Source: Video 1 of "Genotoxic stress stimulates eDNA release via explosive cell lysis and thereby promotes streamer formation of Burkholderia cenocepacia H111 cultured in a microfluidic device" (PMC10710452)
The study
The authors work with Burkholderia cenocepacia H111, a bacterium isolated from a cystic fibrosis patient that carries three prophages in its genome. They examine how DNA-damaging drugs and prophage genes relate to extracellular DNA and to biofilm formation.

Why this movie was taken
To watch live wildtype cells directly under DNA damage, alongside bulk measurements made on liquid cultures. Cells sit on a thin agar pad of ABC medium containing mitomycin C (200 ng/ml), a DNA-damaging agent, and propidium iodide (250 ng/ml), a DNA dye that does not enter intact cells. Pads were kept at room temperature overnight before filming. Green: bacterial cells (how the green signal was produced is not stated). Magenta: DNA. Single panel, epifluorescence. The methods give one image every 20 min for a few hours, with frequent refocusing because the medium evaporated; no clock or scale bar is visible in the frames seen. 19 frames.

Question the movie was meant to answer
What happens to individual cells, and to the DNA signal, over time in the presence of mitomycin C?

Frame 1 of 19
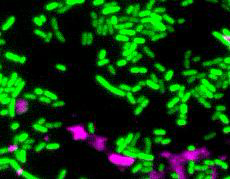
These Burkholderia cenocepacia cells have already spent a night with mitomycin C, and the population is mixed: most cells still keep propidium iodide out, while a few have lost their envelope barrier or spilled their DNA. Mitomycin C crosslinks guanines and blocks replication forks. In well-studied bacteria, RecA then assembles on the exposed single-stranded DNA and triggers LexA self-cleavage, which switches on SOS repair genes and often a division inhibitor. The same signal can wake prophages, whose holins and endolysins breach the membrane and wall. H111 carries three prophages, so the movie can show whether damaged cells lyse one by one and what becomes of their DNA.

Most cells are short rods, singly or in clusters, with no propidium signal. A few are several times longer, as expected if growth continued while division was blocked, though this frame cannot prove SOS induction. One broad, sharply bounded propidium-bright body still has a cell's outline, so it is probably a permeabilised cell with its DNA inside. A fainter rounded body may be a cell that lost its wall's shape. Nearby, irregular, diffuse DNA spreads between intact rods, most likely extracellular DNA from earlier lysis. Phage-driven lysis and direct drug killing both remain possible causes.

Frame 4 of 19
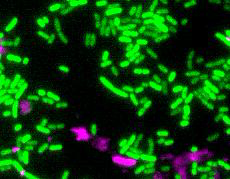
One more cell has probably lysed, just beyond the left border, while almost all the others stay intact. Between two consecutive images, propidium-stained DNA appears there beside short rods that reach further into view than the overall drift explains. In the same step, the neighbouring rod turns slightly and a gap opens between it and the small cell at its end. This timing suggests a sudden rupture that pushed the neighbours, as explosive lysis would, but the dying cell itself is not visible, so cells and DNA shifting in together remain possible.

Elsewhere, the rods exclude propidium and show no clear growth or division, even the elongated one, so these cells are largely arrested or growing very slowly. The permeabilised cell keeps its rod outline and most of its signal, though its overexposed edge already draws in slightly. The loose DNA among the rods grows fainter by more than a quarter, most visibly in its slender arm. That DNA is probably dispersing or being degraded, though dye bleaching or focus could contribute.

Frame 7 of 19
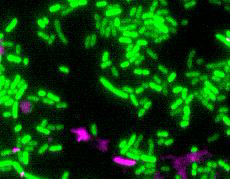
No rod inside the field visibly lyses in this interval, which would be about an hour at the stated 20-minute spacing. The rods still exclude propidium and neither lengthen nor divide, so lysis is rare and asynchronous even though every cell has met the same drug. Cells probably differ in DNA damage, SOS level or prophage state, but this movie has no reporter for any of these.

The DNA already released keeps declining. The branched deposit among the rods loses about a third of its signal and the small loose patch about half, while the compact patch stays bright, as expected if thin DNA disperses or is cut by nucleases first. Bleaching could look similar, with saturation hiding loss from bright bodies. The permeabilised cell looks slimmer, but its overexposed outline draws in by a similar distance along its length and its width, so this is probably falling DNA signal rather than a shrinking envelope.

At the left border, the end cell of the dim pair beside the DNA swings away from its partner in the last step, without fresh DNA. The brighter rod and the small cell that parted earlier stay as they were. Cells there can therefore move without a visible burst, weakening the earlier case for explosive lysis.

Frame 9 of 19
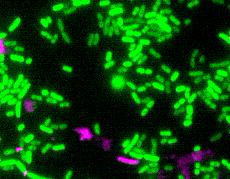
The long cell beside the central cluster has lost its rod shape, rounding into a broad sphere within one imaging step after looking unchanged the frame before. It was about three times the length of a typical rod, and the sphere is roughly two and a half times as wide as the rod was. A Gram-negative rod is held in shape by its peptidoglycan, so the wall has probably been cut and turgor has rounded the cell. The sphere shows no propidium signal above background, so its membrane still seems to be a barrier and its DNA is probably still inside. Failure of the wall before the membrane fits a prophage endolysin: in Pseudomonas aeruginosa, rods rounded by one exclude a similar dye until they explode, usually within a minute (PMC4834629). The cell's own autolysins could do the same. A small neighbouring rod is displaced and turned in the same step, probably pushed as the cell rounded.

At the left border, more of the existing DNA body comes into view as the field drifts, but the part already visible does not brighten. The loose cell beside it swings again without new DNA, so movement there still says little about lysis. Most other rods remain intact.

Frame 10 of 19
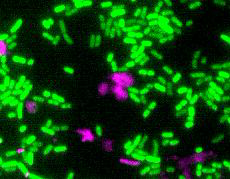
The rounded cell has burst, releasing its DNA onto the pad within one imaging step, nominally 20 minutes. The sphere's own cell signal is gone, and propidium-bright DNA lies in its place as a lobed cloud wider than the sphere, plus a detached patch to one side. The membrane has therefore failed, cell contents have probably dispersed, and the DNA, no longer confined, has spread out. The several lobes may be separate nucleoids, plausible for a long cell that kept replicating without dividing.

The lower of the two rods on one side has swung round, and the rod on the opposite side has turned and shifted, so the rupture probably pushed them; they still exclude propidium. This rod-to-sphere-to-burst sequence strengthens the case for explosive lysis, with wall cutting before turgor-driven rupture. A prophage endolysin fits, but no phage or enzyme is seen, and host autolysins remain possible. Other rods in view stay intact.

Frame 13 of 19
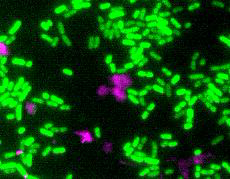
The permeabilised cell beside the lower cluster loses almost all its stainable DNA, fading at each step until only a faint trace remains. It keeps its rod outline and width while fading and throws out no cloud, so this is gradual loss rather than a burst. Nucleases have probably cut the chromosome into pieces small enough to leak through the damaged envelope. Bleaching or focus alone explains this poorly, because the compact DNA patch loses little and a dim rounded body keeps its signal. Its wall apparently held after the membrane failed, so not every dying cell need round up and explode.

The DNA from the burst cell behaves differently: it dims by about a quarter but keeps its lobes and its detached patch. The spread was therefore quick, and the DNA now stays put, probably as long, tangled chromosomes trapped against the agar. The branched deposit thins further and begins to look broken up.

At the left border, the DNA body advances a short way among the cells in the first step, and the small rod beside it is no longer seen. That rod may have lysed and added DNA, or been moved or covered as existing DNA spread. No other rod is lost, none is seen to round up, and the survivors still exclude propidium without clear growth.

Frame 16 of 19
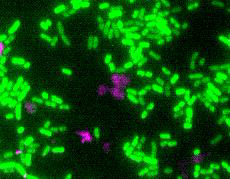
The DNA from the burst cell is being lost where it lies. Its propidium signal falls at every step, by about 40% in all, yet its lobes and detached patch hold their positions and do not widen. Intact chromosomes spreading outward should have enlarged the cloud, so nucleases are probably cutting the trapped DNA into pieces that diffuse away or bind less dye. Those enzymes could come from the dead cell or its neighbours. Bleaching could add to the fading, since each image exposes the dye again.

Older deposits follow the same course: the permeabilised cell's last trace sinks into the background, the small loose patch shrinks, and the branched deposit is almost gone. The compact patch outlasts them, probably because its DNA is denser, though saturation may hide some loss.

At the left border, a rod appears beside the bright one, then lies against the DNA one step later as the edge of that DNA draws back. Cells there evidently move in and out of view, so the rod missed earlier need not have lysed. No further rod rounds up or bursts, and the survivors still exclude propidium. The paired rod near the cloud keeps the gap it already had, without lengthening, so there is no convincing division. Lysis thus adds DNA in rare pulses, each fading over later frames.

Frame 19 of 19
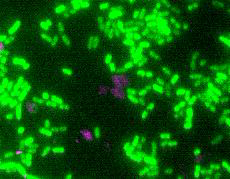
The brightest remaining DNA is now changing shape too. The compact patch keeps its ragged, armed shape at first, then within one imaging step its arms disappear, leaving a smooth oval with a small separate speck. Bleaching would not redraw its outline, so nucleases probably cut the strands holding the arms out, letting the remaining DNA recoil. The burst cell's DNA fades in place, the small loose patch nearly vanishes and the branched deposit is almost undetectable. In the last frame the patch, the burst cell's DNA and the rounded body all dim by a similar fraction as focus softens, so that final drop is not evidence of faster breakdown.

In the same step as the patch's collapse, a thin, long rod near the upper cluster shows a clear gap while its outer ends stay put. It already had a waist in the middle at the start of the movie, so it was probably a late-dividing cell or a pair of joined cells that has now parted without growth, although loss of a middle segment is also possible.

No further cell rounds up or bursts. Most cells therefore end the movie still excluding propidium, while the few that lysed supplied short-lived pulses of extracellular DNA.

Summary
Every H111 cell meets mitomycin C, which damages DNA, yet few lyse. At the start, after overnight exposure, most rods exclude propidium iodide, with one permeabilised cell and loose DNA among them. At the nominal 20-minute spacing, DNA appears at the left border by 40 min (frame 3) from an unseen source, then fades. At 2 h 40 min (frame 9) the long central rod becomes a propidium-negative sphere, so its wall probably failed while its membrane held. By 3 h (frame 10) it has burst into lobed DNA, and neighbouring rods have shifted. A prophage endolysin, induced through the SOS response, could cut the wall, but neither is reported here. At 3 h 20 min (frame 11) the border DNA spreads a little and a small rod beside it is no longer seen, a possible but unproven second lysis. The permeabilised cell loses nearly all its DNA by 4 h (frame 13) without bursting. The burst cell's DNA fades in place to under half its first signal by 6 h (frame 19), probably through nucleases, with bleaching contributing. Most survivors stay intact without clear growth.

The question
The movie answers this partly. Individual cells follow different courses: most remain rod-shaped and exclude propidium, one rounds up and bursts (frames 8 to 10), and one already permeabilised cell loses its DNA gradually (frames 1 to 13). Bursting releases DNA within one imaging step, and that DNA fades from the next frame on (11 to 19), so explosive lysis is a visible source of extracellular DNA. Only one complete burst is seen, however. The border DNA has no visible source cell, and rods there also move without any gain in DNA. Without an untreated control, prophage mutant or SOS reporter, the movie cannot show that mitomycin C or a prophage caused the lysis, nor whether the DNA supports biofilm.

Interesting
First, the cell that burst was about three times the typical length. In Pseudomonas aeruginosa, cells that round and explode are also often longer than their neighbours, some up to three or four times, and the process needs RecA (PMC4834629). Blocked division may mark strong SOS induction and give a larger DNA release. Confidence is low, from one cell, and other elongated cells survived. Tracking many cells with SOS and prophage-lysis reporters, alongside prophage-deletion strains, would test it.

Second, the permeabilised cell loses its DNA signal without rounding or bursting (frames 1 to 13). This may be a second route of death, with membrane failure before wall failure and DNA leaking out as fragments. Its apparent narrowing is not good evidence for a shrinking envelope: the outline draws in by a similar distance in length and width while overexposed, then holds its width as the signal fades (frames 10 to 12). Membrane and wall dyes, with holin and endolysin mutants and shorter exposures, could separate the routes.

Third, the DNA deposits do not fade together. Between frames 7 and 13 the small loose patch loses about half its signal and the branched deposit nearly as much, while a dim rounded body barely changes, so bleaching alone is unlikely. The compact patch then loses its arms and becomes a smooth oval by frame 18. Strands anchored to the agar or held by proteins may have been cut. Confidence is moderate that its structure changed, low that nucleases did it. Nuclease mutants, added DNase, DNA-binding-protein staining and reduced exposure would help.

